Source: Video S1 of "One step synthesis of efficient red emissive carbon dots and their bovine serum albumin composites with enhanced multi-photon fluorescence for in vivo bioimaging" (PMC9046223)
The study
The authors make red-emitting carbon dots (FA-CDs) from citric acid and urea in formic acid, combine them with bovine serum albumin (FA-CDs@BSA), and test their optical properties, toxicity, distribution in mice and use as imaging probes.

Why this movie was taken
It tests the probe for two-photon imaging of the ear's blood vessels in a live mouse. An anaesthetised 6- to 8-week-old female B6-albino mouse lies with one ear attached to a coverslip. Excitation is a 1150 nm femtosecond laser (about 4.5 mW at the sample) through a 40X water-immersion objective. Green (506–593 nm) is the second harmonic signal from collagen fibres; red (604–678 nm) is the channel used to collect two-photon fluorescence from FA-CDs@BSA. The single panel overlays both channels. The recording covers one minute; 200 µL of FA-CDs@BSA solution is given intravenously 15 s after the start. The label reads "Play Speed: 4X"; no clock is printed. Scale bar 50 µm.

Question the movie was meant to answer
Does the red signal in the ear change after the intravenous injection, and if so, when and where?

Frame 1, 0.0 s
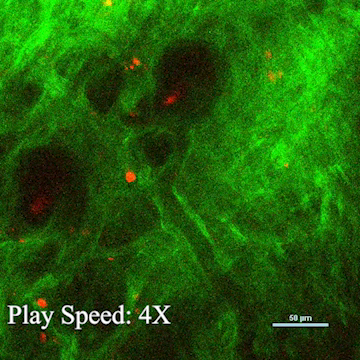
The living ear skin is held here before any probe has reached it. Its dermis is a mesh of type I-rich collagen, whose ordered fibrils generate the second harmonic at about 575 nm without any dye. Cells, blood and lipid lack that order, so they appear as gaps in the mesh. The two largest gaps, roughly 60 µm across, are probably hair follicles with their sebaceous glands. Each holds an elongated glow that could be a hair shaft. A narrow collagen-poor channel lined by bright fibres runs diagonally through the lower centre and may be a vessel, though structure alone cannot prove it.

Ear arterioles, capillaries and venules carry plasma that feeds the skin, and their endothelium normally holds back most albumin. A probe bound to albumin should therefore arrive with the blood and at first mark the plasma, showing which gaps are perfused and whether the walls leak.

No vessel-shaped signal is present in the probe channel yet. The compact spots, up to about 10 µm, precede injection, so they are endogenous, perhaps autofluorescent cells, granules or sebaceous material. Melanin is unlikely in an albino animal. They form the baseline against which any arrival must be judged.

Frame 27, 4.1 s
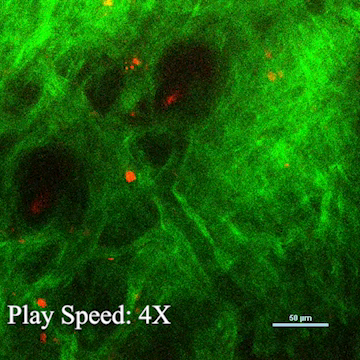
The ear's blood has not yet brought detectable probe into this field. The diagonal channel and the other collagen-poor gaps stay empty of FA-CDs@BSA signal. If the labels count playback time, 4.1 s at 4X is about 16 s of real time, just after injection, and the bolus would probably still be on its way through the heart and lungs. If they are real time, nothing has been injected. Either way, an empty vessel is not yet a failed one.

One new view appears at the end of the interval, and in it the faint haze in the probe channel falls sharply. It falls in collagen, gaps and presumed follicles alike, most in the later-scanned lower part of the field. Tissue label would not be lost evenly from such different structures, so this is probably stray light or a detector offset ending during a slow scan, and the haze of the first view was not a tissue signal.

The dermis itself does not change: the collagen keeps its pattern, and the bright spots keep their places, which fits fixed endogenous material rather than circulating cells.

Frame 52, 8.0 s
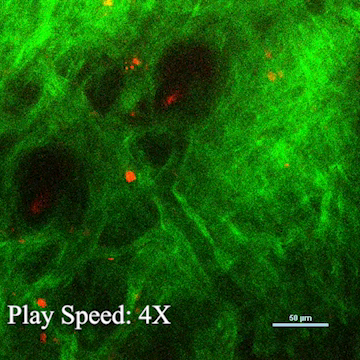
The ear gives no new evidence about delivery of FA-CDs@BSA over this interval. Collagen, presumed follicles, endogenous spots and even the image grain match the view that appeared at 4.1 s, so this is one image held for about 4 s. The diagonal channel and the other collagen gaps hold no probe in that view, but the repeat cannot show that the blood stayed unlabelled throughout, nor that the tissue was still.

The meaning of the empty vessels depends on the clock. If the labels are playback time, about 32 s of real time have passed, some 17 s after injection began. A mouse's blood usually circulates within several seconds, so this delay would start to look long. A slow 200 µL injection, anaesthesia, a cool ear with constricted arterioles, or dilution below detection could explain it. If the labels are real time, the probe has not yet been given.

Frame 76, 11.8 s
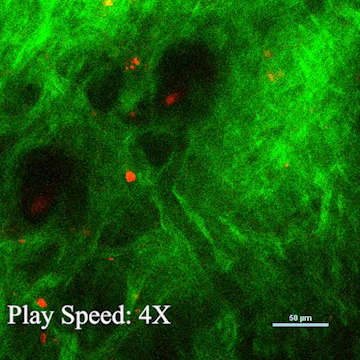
The ear still shows no delivery of FA-CDs@BSA: the diagonal channel stays empty in the one new view, which appears just after 8.0 s and is then held. The faint haze in the probe channel falls further inside the upper presumed follicle and the surrounding upper dermis, the opposite of what arriving plasma label would do, while the lower follicle, already dark, stays the same. That completes the loss of stray background seen at 4.1 s and leaves an even, low baseline.

The tissue plane holds. Collagen around the rounded and triangular gaps keeps the pattern of the earlier views, apart from image grain, so neither breathing nor drift has visibly moved the ear. The endogenous spot near the upper follicle is a cluster of smaller granules that keeps its layout. Fixed granules fit material stored inside resident cells, such as lipofuscin-like pigment, though their identity is unproven. With tissue and baseline this steady, a later signal tracing connected vessels could not easily be blamed on movement.

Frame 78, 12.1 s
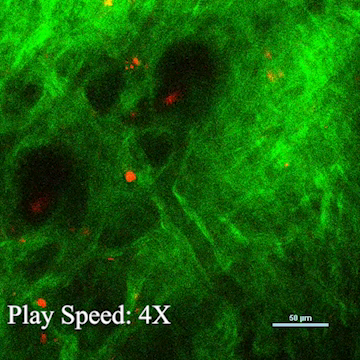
The ear still carries no plasma label. In the new view the diagonal channel, the rounded and triangular gaps and the tissue above the upper follicle all stay at the baseline reached in the previous view. A dim speck beside the granule cluster is a little easier to see, but it was already there at the start and varies in brightness from view to view, as a faint endogenous granule near the noise would. Nothing forms a connected path, so there is no sign of early arrival.

The collagen borders and the large spots keep their places and pattern, and the glow in the upper follicle is about as bright as before, so the hair-like structure and the dermis around it are being sampled at the same depth. The tissue view has now renewed at roughly 4 s intervals on the label clock and held between, so a bolus could still arrive unseen between views.

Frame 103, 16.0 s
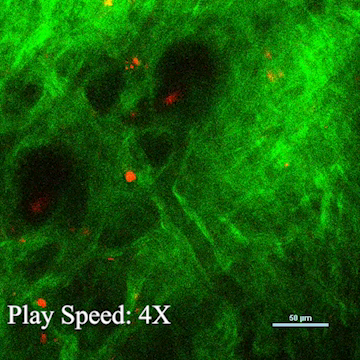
The ear tissue gives no new information here: collagen, presumed follicles, endogenous spots and even the image grain match the 12.1 s view, so this is one held image. The diagonal channel still shows no FA-CDs@BSA, but the repeat cannot show that blood stayed unlabelled throughout.

The clock now reads differently. If the labels were 4X playback time, 16.0 s would mean about 64 s, beyond the stated one-minute recording. Real time fits better, and a new view every 4 s is a plausible scanning rate. The held view would then date from about 12 s, before the 15 s injection. This weakens the idea that the bolus was in transit or late at 4.1 and 8.0 s: the empty channel is probably still baseline. The three views shown so far without stray light or vessel signal would then serve as the pre-injection control.

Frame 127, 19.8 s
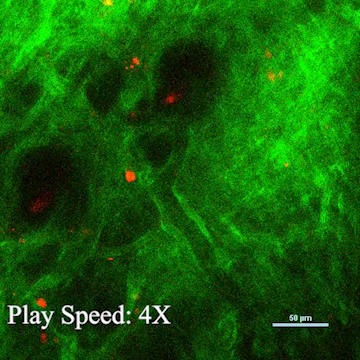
The ear's blood still carries no detectable FA-CDs@BSA through this plane. The tissue view renews once, just after 16.0 s, and then holds. In it the diagonal channel, bordered by collagen, runs up toward the triangular gap. A sheath of collagen around a space some 20 µm wide would suit a small vessel, but its interior stays as empty as before.

The collagen pattern, the granule cluster and the glows inside both presumed follicles match the earlier views within the image grain, so the tissue has not moved or changed depth. The lack of signal therefore reflects the blood rather than a lost plane.

In real time this view dates from about 16 s, only a second after injection began, when the bolus would probably still be in the veins, heart or lungs. It is too early to test whether plasma carries the probe here.

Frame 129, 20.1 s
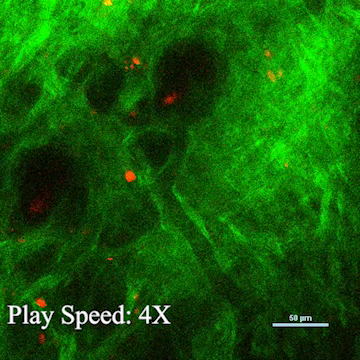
The ear's blood still brings no detectable FA-CDs@BSA into this plane. The view renews just after 19.8 s, and both the diagonal channel and the gap leading into it stay as empty as before. In real time this is about 5 s after injection began. A fast tail-vein-type bolus could just be reaching the ear by now, but a 200 µL dose takes seconds to give and would be diluted about tenfold in a mouse's roughly 1.5–2 mL of blood, so an empty channel is not yet surprising.

The dermis is unchanged: the collagen around the channel, the gaps and the follicles keeps its pattern, with no sign of a focus change. Probe entering blood would brighten a lumen against this constant mesh. The endogenous spots and granule cluster keep their places, so they remain a stable baseline for later views.

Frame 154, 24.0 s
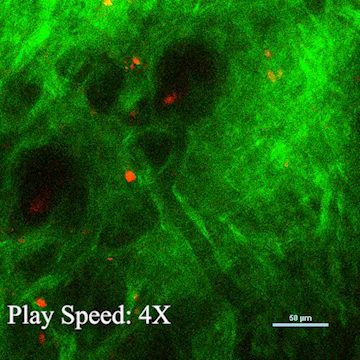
The ear gives no new evidence about delivery over this interval. Collagen, presumed follicles, endogenous spots and even the image grain match the view that appeared just after 19.8 s, so this is probably one image held for about 4 s. The diagonal channel and the gap leading into it hold no FA-CDs@BSA signal, but the repeat cannot show that the blood stayed unlabelled throughout.

If the labels are real time, the tissue was last sampled about 5 s after injection began, and the next view would sample it at about 9 s. Mouse blood typically circulates within several seconds, so labelled plasma could well reach the ear during this unseen gap. Probe carried by flow should then fill connected lumens, while the endogenous spots and collagen stay as they are here.

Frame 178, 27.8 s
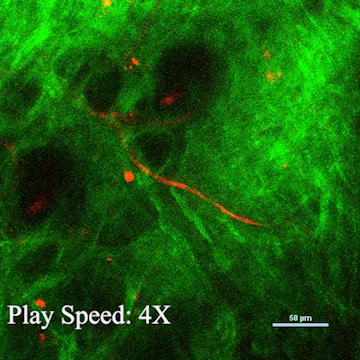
Blood has now carried FA-CDs@BSA into the ear's capillaries. In the single new view just after 24.0 s, a continuous thread about 4–5 µm wide, capillary calibre, lights up from beneath the rounded gap, passes the triangular gap and runs at least 150 µm through the dermis. Fainter segments pass under the rounded gap, curve under the upper follicle and skirt the far side of the lower one, fitting the capillary beds that feed follicles. A still fainter, wider streak leads away from the granule cluster, perhaps a second vessel just starting to fill. The tissue moves sideways by only about a micrometre and the collagen pattern is otherwise the same, so plasma label explains these paths.

If the labels are real time, arrival falls between about 5 and 9 s after injection began, in keeping with the roughly 10 s reported for a tail-vein bolus to reach ear arteries and arterioles in another mouse study (PMC6048163). Filling went unseen between views, so flow direction is unknown. Uneven brightness probably reflects vessel depth and passing red cells. No haze surrounds the thread yet, though it is early to judge the endothelium.

The diagonal channel remains empty, so it now looks a doubtful vessel.

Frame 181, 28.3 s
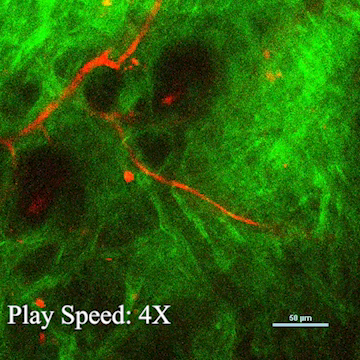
Labelled plasma has now filled a larger vessel, so FA-CDs@BSA is spreading through a connected network. It runs about 200 µm, roughly 6–7 µm wide, arching over the rounded gap, with a stub at the bend and fine side branches toward the lower follicle. One branch is the far-side segment that was faint at 27.8 s and is now brighter and joined to it; the other is only a short stub. The lit capillary reaches the vessel by way of the fine segment under the rounded gap.

Because the capillary lit one view earlier, this vessel may be a postcapillary venule collecting labelled blood. In mouse ear a bolus fills arterioles, then capillaries, then venules (PMC6048163), though a separate, slower supply route would give the same order. In real time, filling falls roughly 9–13 s after injection began.

The collagen does not change, so refocusing cannot explain it. The segment under the upper follicle dims, perhaps as a dense first bolus passes. The probe channel also rises by the same amount inside follicles and empty corners, which points to stray light or display rather than leakage. Above that step, a faint blurred band appears in the dermis beyond the upper follicle, either a vessel out of the plane or the first label outside vessels.

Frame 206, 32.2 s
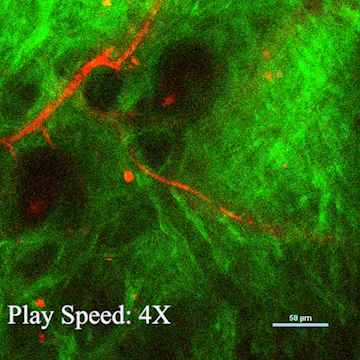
The vessels keep FA-CDs@BSA in their plasma, while signal begins to build in the dermis around and between them. One new view appears by 32.2 s. The larger vessel's previously patchy lower limb becomes continuous and broader, about 8 µm, and the side-branch stub brightens and lengthens toward the lower follicle. In real time this is about 17 s after injection began, so plasma has probably recirculated and mixed, evening out the first bolus.

The capillary dims beside the triangular gap and along its middle, and has a short dark break that a passing red cell could cause. The collagen is unchanged, so a depth change is a poor explanation; a falling plasma concentration after the first bolus fits better.

A haze now flanks the larger vessel, fills the space beside its upper limb, and strengthens the blurred band in the dermis beyond the upper follicle. Follicle interiors do not brighten, so this is not a change of background. It could come from vessels filling just outside the plane or from probe that has crossed the endothelium; only its later course can separate these.

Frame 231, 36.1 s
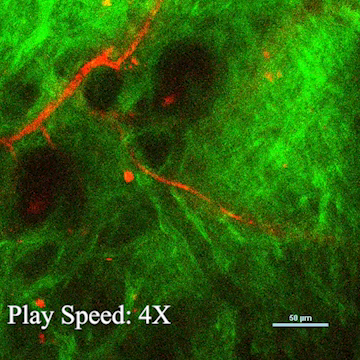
The ear gives no new evidence about blood flow or probe retention over this interval. The labelled vessels, collagen, endogenous spots and even the image grain match the view from 32.2 s, so this is probably one image held for about 4 s. If the labels are real time, it still samples the plasma about 17 s after injection began, and neither continued retention nor clearance can be judged from the repeat.

The held view does show how FA-CDs@BSA is distributed. The capillary is crisp in its middle stretch, has a short dim break, then fades into a diffuse tint away from the follicles. It probably slopes out of the focal plane there, and a passing red cell, which excludes plasma dye, could also cause the break. Because flowing red cells would move far between views, only the next view can separate these: a depth effect should stay put, whereas a cell gap should not. The haze beside the larger vessel likewise remains untested as leakage.

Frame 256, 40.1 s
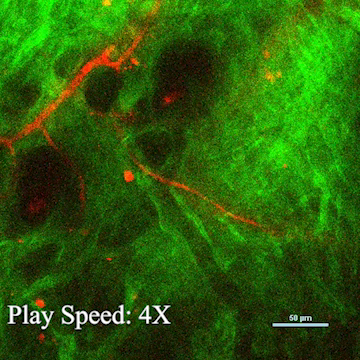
The lower follicle's capillary supply has now filled further: in the one new view just after 36.1 s, a thin loop appears around the near edge of the follicle, continuing the side branch that was a stub at 28.3 s and slightly longer at 32.2 s. This loop carried no label when the first capillary filled, and the segment seen at 27.8 s lies on the follicle's other side. The stepwise lengthening suggests labelled plasma entering a slow capillary, perhaps outward from the larger vessel, about 12 s after the first one lit. The local collagen shows no matching change, though a very small depth change cannot be excluded. If flow does run outward, the larger vessel supplies this capillary, which weakens its reading as a venule. Such perifollicular capillaries feed the follicle.

The upper limb and the capillary's middle dim, while the haze beside the limb and in the dermis beyond the upper follicle gains strength. In real time this is about 21 s after injection began. Signal rising outside the lumens while they dim is what early escape of probe would do, although vessels filling out of the plane remain possible.

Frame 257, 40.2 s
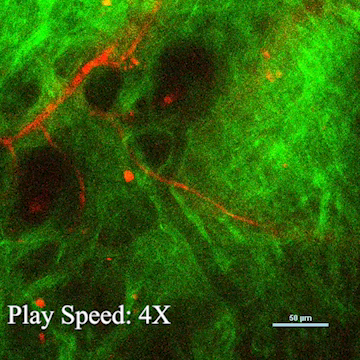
The ear's vessels still hold FA-CDs@BSA in their plasma, and the dermis outside them is still gaining signal. In the one new view the loop round the lower follicle is as bright as before or a little brighter, so its filling lasts, while the trunk and capillary dim slightly. The haze beside the upper limb and the band in the dermis beyond the upper follicle both strengthen again, reaching toward the capillary.

At the larger vessel's bend, the link to the upper limb dims, while the trunk runs straight into the former stub. That makes my 28.3 s description of one arching vessel too simple: this is probably a fork, its second arm blurred by the haze or lying at another depth. The collagen keeps its pattern, so the dimming of the link is more likely a change in its plasma or red-cell content than refocusing, though the movie cannot show flow.

In real time this is about 25 s after injection began. Follicle interiors and the rounded gap stay dark, so the gain lies in the collagen-rich tissue or in unresolved vessels there. Probe leaving the blood is now a real possibility.

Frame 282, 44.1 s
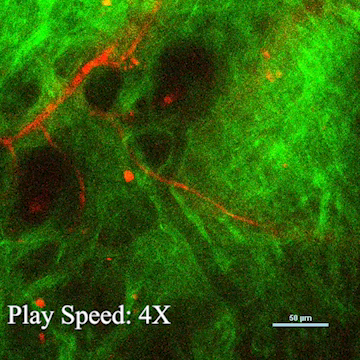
The ear gives no new evidence about flow, leakage or clearance over this interval. Vessels, collagen, endogenous granules and even the image grain match the view that appeared by 40.2 s, so this is probably one held image, sampling plasma about 25 s after injection began if the labels are real time.

That view does bear on the unlabelled tissue. The collagen-sheathed diagonal channel contains no FA-CDs@BSA, although the capillary passing its upper end and the forked vessel are filled. Plasma should have recirculated several times by then, so the channel is unlikely to be a normally perfused blood vessel. A nerve, a strip of muscle or a lymphatic would all fit. A lymphatic would normally receive albumin only after it had slowly left the capillaries, far later than this, so emptiness cannot separate these options. The triangular and rounded gaps also stay dark beside labelled vessels, as cells or lipid outside the circulation would.

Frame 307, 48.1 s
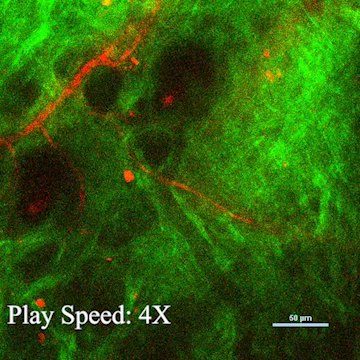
The ear's vessels still hold FA-CDs@BSA in their plasma, and the one new view, present by 44.3 s and then held, supports a fork in the larger vessel. Its link around the rounded gap can again be followed to the upper limb, while the trunk also meets a second branch that runs faintly beside that limb. The dimming of the link at 40.2 s was therefore not a lasting blockage.

The trunk and capillary continue to dim, and the loop around the lower follicle weakens. No vessel gains much in exchange, and the collagen keeps its pattern, so a general fall in plasma probe fits better than tilt or refocusing. Passing red cells could add to the capillary's breaks.

In real time this is about 29 s after injection began. The tint between the branches and the band in the dermis beyond the upper follicle have strengthened again, and the dermis above the capillary now glows diffusely, while follicle interiors have barely changed. Light from the out-of-focus parts of these dimming vessels should fall with them, so the steady rise favours probe collecting in the tissue, or slow filling of vessels outside the plane.

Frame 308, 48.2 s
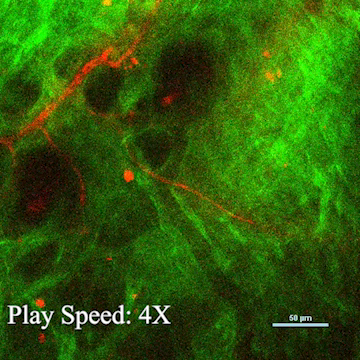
The follicle and its neighbouring cells are still supplied by capillaries holding labelled plasma. In the one new view, the side branch runs from the trunk around the lower follicle, and its loop is slightly brighter than at 48.1 s, so it had not emptied. The capillary beside the triangular gap is about as bright as before but less broken, as moving red cells would allow.

A fine labelled arc hugs the underside of the rounded gap and joins the capillary, along the route lit since the first arrival. An unlabelled, roughly 32 µm body wrapped by a capillary fits a dermal fat cell, though no lipid marker confirms it.

In real time this is about 33 s after injection began. The trunk and the capillary's middle dim a little more, and the diffuse signal in the dermis between the upper follicle and the capillary creeps up, while the haze close to the larger vessel no longer clearly rises. The vessel edges can still be traced, but they stand out less because tissue signal rises around a fading lumen. The endothelium can no longer be called tight to all of the fluorescent material.

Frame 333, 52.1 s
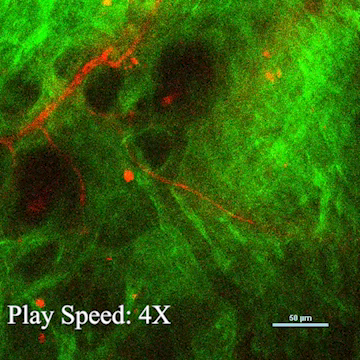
The ear gives no new evidence about flow, leakage or clearance over this interval. Labelled vessels, collagen, endogenous spots and even the image grain match the view that appeared by 48.2 s, so this is one held image, sampling plasma about 33 s after injection began if the labels are real time.

That view does show where the fluorescence has and has not gone. The side branch runs around the lower follicle's rim, but the follicle's interior stays dark apart from the hair-like glow that preceded injection, whereas the collagen-rich dermis beyond the upper follicle glows diffusely. Follicle epithelium has no vessels of its own and is fed by diffusion from capillaries outside it, and its closely packed cells would slow probe entry. Loose dermis offers more fluid space for material leaving the blood. In other work, albumin-bound dye stayed largely in blood while unbound small dye spread into peripheral tissue (PMC3702610). If the dermal glow is leakage, carbon dots not held by albumin are one possible source, but the movie cannot tell bound from free probe.

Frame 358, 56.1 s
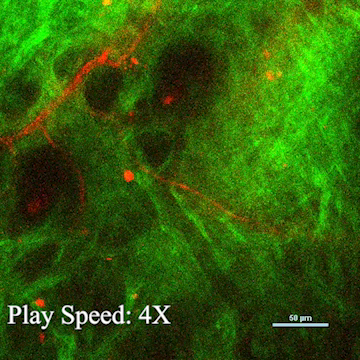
The ear's vessels are losing contrast, and the tissue around them is gaining signal. In the one new view, present by 52.3 s and then held, the trunk and its link at the bend dim, and the capillary fades beside the triangular gap and along its middle, while the endogenous spots keep their brightness. The capillary's diffuse far end brightens slightly against its surroundings. The collagen is unchanged, so these changes are hard to put down to a shift or tilt, although a very small depth change could still affect such thin vessels.

The dermis between the upper follicle and the capillary brightens again as the lumens dim, and follicle interiors do not. Probe mixing into a larger blood volume would dim the vessels but would not brighten tissue; probe crossing the vessel walls would do both. In mouse ear, tracers below about 15 nm leaked from postcapillary venules, and nearby tissue brightened gradually after injection (PMC9339680). An albumin-sized probe falls in that range, so partial leakage is plausible here. In real time this is about 37 s after injection began. Vessels slowly filling out of the plane remain the main alternative.

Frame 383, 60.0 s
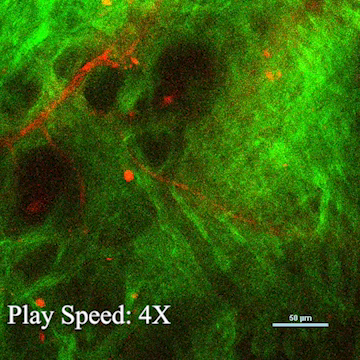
The ear's vessels still hold FA-CDs@BSA about 41 s after injection began, if the labels are real time, but with much less contrast than at first filling. In the one new view, present by 56.4 s and then held, the capillary is still traceable beside the triangular gap, but its middle stretch stands out from its surroundings by little more than a third as much as at 28.3 s. The trunk holds steady since 56.1 s, while the upper limb sinks further into haze and the follicle loop dims slightly. The collagen keeps its pattern, so lost focus is not the main cause.

Outside the vessels, the dermis beyond the upper follicle has brightened in almost every view since 28.3 s, at a nearly constant rate, and now forms a broad glow reaching the capillary. Follicle interiors and the rounded gap gained little. Overall, the probe reached this plane roughly 5–9 s after injection began and remained in a connected microvascular network, but not all of the fluorescence clearly stayed there. Slow escape of part of it into the collagen-rich dermis fits falling lumens and rising tissue best; out-of-plane vessels that fill late could add to it.

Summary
The ear's microvessels deliver plasma through a collagen-rich dermis, past two presumed hair follicles and rounded gaps that may be fat cells. Until 24.0 s, no vessel carried detectable FA-CDs@BSA; the endogenous spots and follicle glows were already present. In the view beginning just after 24.0 s, labelled plasma filled a capillary about 4–5 µm wide, with faint segments near both follicles and a trace in the upper limb of a larger vessel. By 28.3 s that larger vessel, about 6–8 µm wide and later recognised as a fork, was bright. A branch to the lower follicle lengthened stepwise and its loop was clear from the view beginning just after 36.1 s. The network stayed labelled to 60.0 s, but the lumens dimmed: the capillary's contrast fell by about 60% from 28.3 s and the trunk's by about 40% from 32.2 s. Over the same views a diffuse signal grew in the dermis beyond the upper follicle and beside the larger vessel, while follicle interiors gained little. The collagen pattern stayed constant apart from a sideways step of about 1 µm at 24 s, so refocusing is unlikely to explain these trends. Partial escape of probe into the dermis fits best, with late-filling vessels out of the plane as the alternative.

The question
Yes: the probe signal rises after the stated injection time, first inside connected vessels and then also diffusely in the dermis. The 0.0 and 16.0 s frames show no vessel; the capillary appears at 27.8 s, in a view held from just after 24.0 s, and the larger vessel is bright by 28.3 s. At 44.1 and 60.0 s the vessels are still labelled but weaker, and the dermal glow is stronger. The movie answers where clearly and when only partly. Views renew about every 4 s, the injection is not visible, and the "4X" label conflicts with a one-minute recording. If labels are real time, first arrival falls roughly 5–9 s after injection began. A uniform step in background at 28.3 s, shared by follicle interiors, is probably stray light or display and not tissue label. One animal without a vehicle, BSA-only or large-tracer control cannot separate probe properties from injection effects.

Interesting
Dermal signal rose nearly linearly from 28.3 to 60.0 s while the vessels dimmed. I am sure of both trends and moderately sure that they reflect leakage: in mouse ear, tracers below about 15 nm leak from postcapillary venules (PMC9339680). The material could be albumin-bound or free carbon dots. Repeated z-stacks with a large co-injected dextran, plus a free FA-CDs control, would separate leakage, release from albumin and out-of-plane vessels.

The capillary filled one view before the wider vessel, which may therefore be a postcapillary venule. However, the follicle loop seemed to fill outward from that vessel, as a supply vessel would do. Confidence is low. Fast line scans of red-cell direction, with smooth-muscle actin staining, would test it.

The collagen-sheathed diagonal channel showed no labelled lumen while a capillary crossing its upper end filled. It could be a nerve, muscle strip or lymphatic; I am fairly sure it is not a normally perfused blood vessel in this plane. Staining for βIII-tubulin, muscle actin and LYVE1 in the same ear would identify it.

